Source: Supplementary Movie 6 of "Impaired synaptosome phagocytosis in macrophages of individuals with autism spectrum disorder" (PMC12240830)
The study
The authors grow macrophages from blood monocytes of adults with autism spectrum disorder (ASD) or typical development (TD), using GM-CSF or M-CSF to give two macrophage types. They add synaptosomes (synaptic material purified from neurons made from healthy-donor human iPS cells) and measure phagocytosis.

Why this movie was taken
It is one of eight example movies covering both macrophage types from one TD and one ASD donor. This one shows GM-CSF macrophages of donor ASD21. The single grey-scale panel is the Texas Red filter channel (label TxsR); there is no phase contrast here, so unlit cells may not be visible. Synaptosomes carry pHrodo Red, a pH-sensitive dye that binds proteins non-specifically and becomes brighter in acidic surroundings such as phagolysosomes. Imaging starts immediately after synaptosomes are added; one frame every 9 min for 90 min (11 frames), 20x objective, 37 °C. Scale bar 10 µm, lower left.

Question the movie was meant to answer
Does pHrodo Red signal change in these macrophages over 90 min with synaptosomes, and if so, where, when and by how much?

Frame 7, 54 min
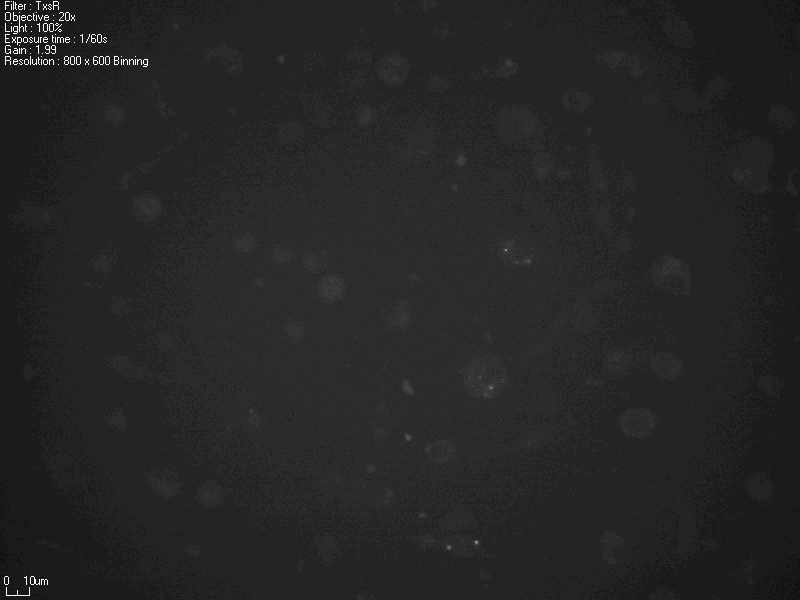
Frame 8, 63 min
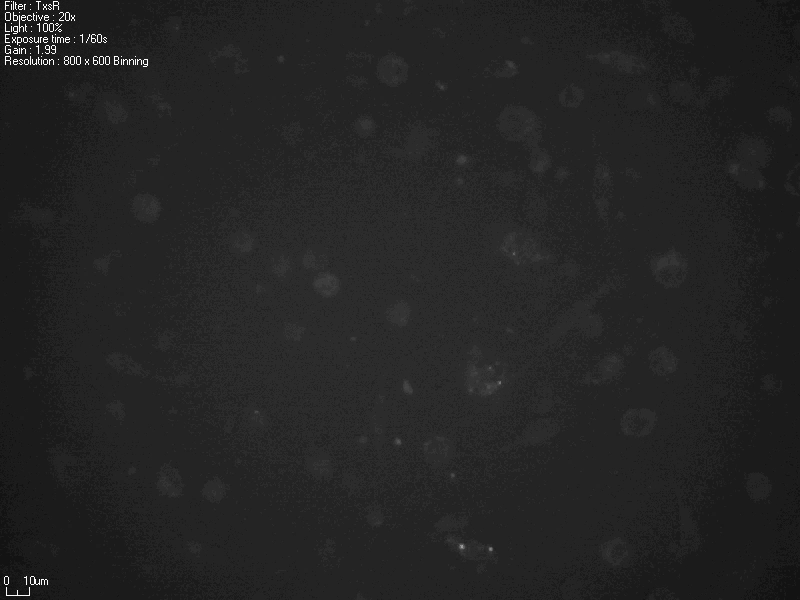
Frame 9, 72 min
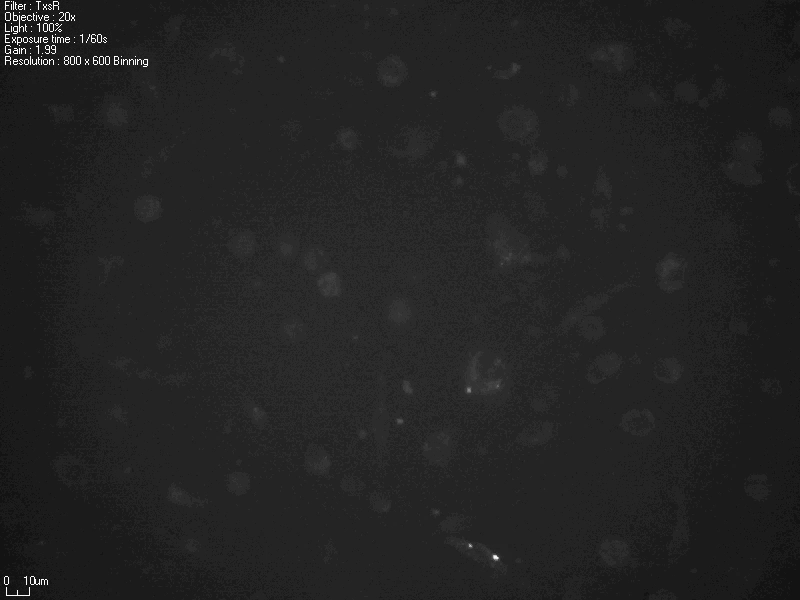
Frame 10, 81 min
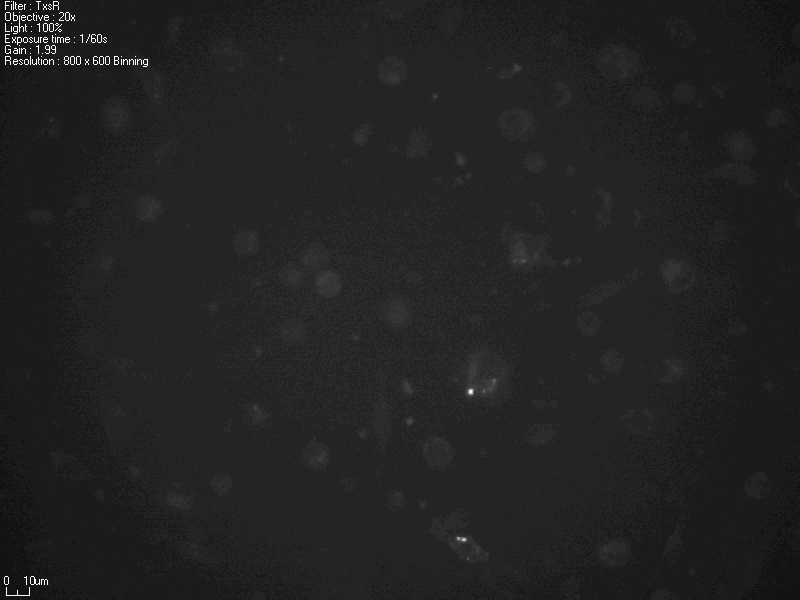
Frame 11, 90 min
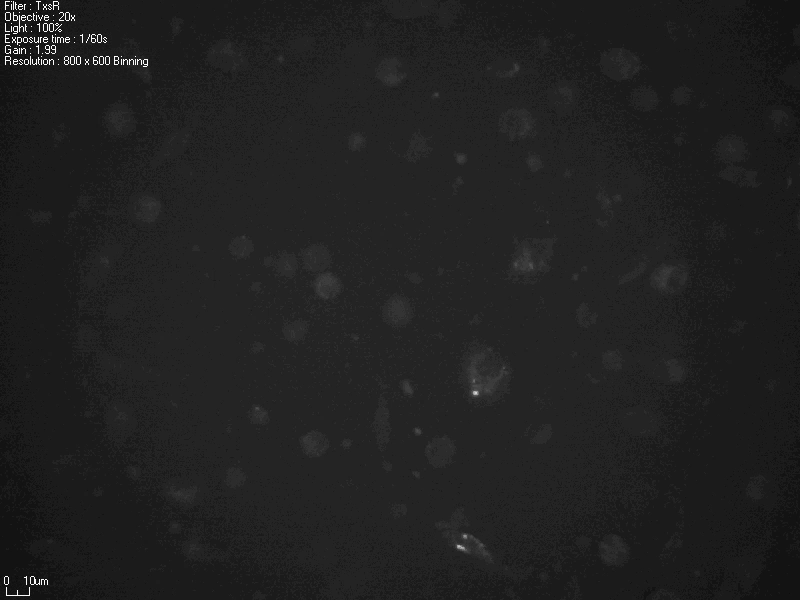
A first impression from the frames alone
The brightest compartment of the cell develops at its extreme periphery and stays there. Frames: a dim marginal grain at 63 min brightens at 72 and 81 min almost in place, while the more central sharp puncta fade. It reaches about 194 display levels above local background at 81 min and is about 152 at 90 min. At 90 min it is still at the cell margin, not beside the dark area that is probably a nucleus or vacuole. Established knowledge: maturing phagosomes usually move inward along microtubules as they acidify, and pHrodo brightens with falling pH. Inference: this may be a phagosome that acidifies while held at the edge, a rear (uropod-like) store, or a site where several cargoes merge. A rise over two 9-min intervals is slow for one phagosome. Alternatives are more cargo collecting in one place, or a change in depth.

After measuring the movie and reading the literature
Brightest spot ends up inside the cell edge
In one macrophage fed dye-labelled synapse fragments, one spot brightens roughly ninefold within 18 minutes while moving little, but by the end it lies several micrometres inside the cell rather than at its edge, and the cause of the brightening is untested.

What could not be tested comes first: nothing in these files separates acidification from cargo arriving, since there is no pH-insensitive dye, no inhibitor and no stack. The case is one spot in one cell.

The brightening is real. The spot is absent at 45-54 min, just detectable at 63 min, and then climbs: aperture sums 487, 1527, 4300, 2982, against empty apertures with standard deviation 31-97. Peaks above surroundings are 27, 83, 197 and 160. Drift is under one pixel and spot width is constant.

The position was overstated. At 81-90 min a faint rim surrounds the spot, which lies 11-12 pixels inside it, about 5 µm; some two thirds of the footprint is closer to the edge. By depth it is still just in the outer half (0.45-0.47). So it is off-centre, not at the extreme edge.

Why did it look marginal earlier? Grey values come in steps of about eight, and a faint rim can be lost within one step. When I requantised the late frames on a raised background, apparent depth fell from about 12 to 8.5-9 pixels. That is part of the way to the 7 and 5 pixels measured at 72 and 63 min. All 6 matched cell-intervals with a background step grew in apparent area, against 10 of 80 without; but median cell area in the field did not grow. Real spreading of this cell past the spot therefore remains possible.

The paired phase movie shows a dark granule at the spot in 4 of 4 frames, a match reached in only 6 of 55 observations of other sharp puncta. Its contrast changes little while fluorescence rises ninefold. I infer that cargo was there and the dye brightened, but the granule first appears in the same frame as the glow, so later arrivals are not excluded.

Other movies show brightening puncta, but at 90 min the brightest sharp one is in the outer half in only 2 of 53 cells. There is no general edge store.

The source paper reports whole-cell ratios only. Single-phagosome work already shows that phagosomes held at the periphery acidify more slowly and less fully (PMC9512794), and that small phagosomes wander and pause (PMC5719076). What is left is a new cargo and cell type in a single uncalibrated example: an ordinary event, its position exaggerated at least in part by the display.

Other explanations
1. More cargo arriving or phagosomes fusing at one place, 23%. For: rise over two intervals; granule first seen at frame 8. Against: spot size and phase contrast do not grow in step; both near the resolution limit.
2. Acidification begun at the true margin, the cell then spreading past it, 12%. For: 4-7 px at frames 8-9, smaller masks at 6-7, simulation not fully accounting for it. Against: rim one grey step tall would be hidden; 11-12 px inside at the end.
3. Focus or depth, 7%. For: widefield, one plane; decline at frame 11. Against: constant width; field did not brighten together.
4. Particle on or under the cell, 3%. Against: the dye is dim outside acid compartments (established); no stack.
Drift excluded; no repeated frames seen.

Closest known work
PMC9512794 (opened), nearest: single phagosomes with pHrodo Red and a reference dye in RAW264.7. Those held near the periphery still acidify, at 0.26 pH unit/min to pH 5.3, less fully than free ones (4.7); about 30% that never moved fast acidified minimally, and nocodazole abolished acidification. Same: a phagosome can acidify without inward transport. Differs: IgG beads, mouse line, imposed force.
PMC5719076 (opened): 1 µm phagosomes move both ways, mostly leave the perinuclear region and pause at length (36%). Differs: beads, no pH.
PMC12274743 (opened): live uptake of pHrodo synaptosomes by mouse microglia, per-cell measure.
PMC12864862 (abstract only): perinuclear lysosomes more acidic than peripheral ones.
Left as new: only the cargo and cell type, in one cell and without a pH calibration.

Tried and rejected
Edge preference: rejected by census, which does register outer positions when present (0.27, 0.36). Drift: rejected. Display steps as the whole cause of the apparent margin: tested by simulation, only partly sufficient. Spreading of this cell: not excluded. Phase outline of the lower-left side: failed, contrast too low. Accumulation against acidification: not separable here. One run failed and two gave no output; rerun as 28 and 29.

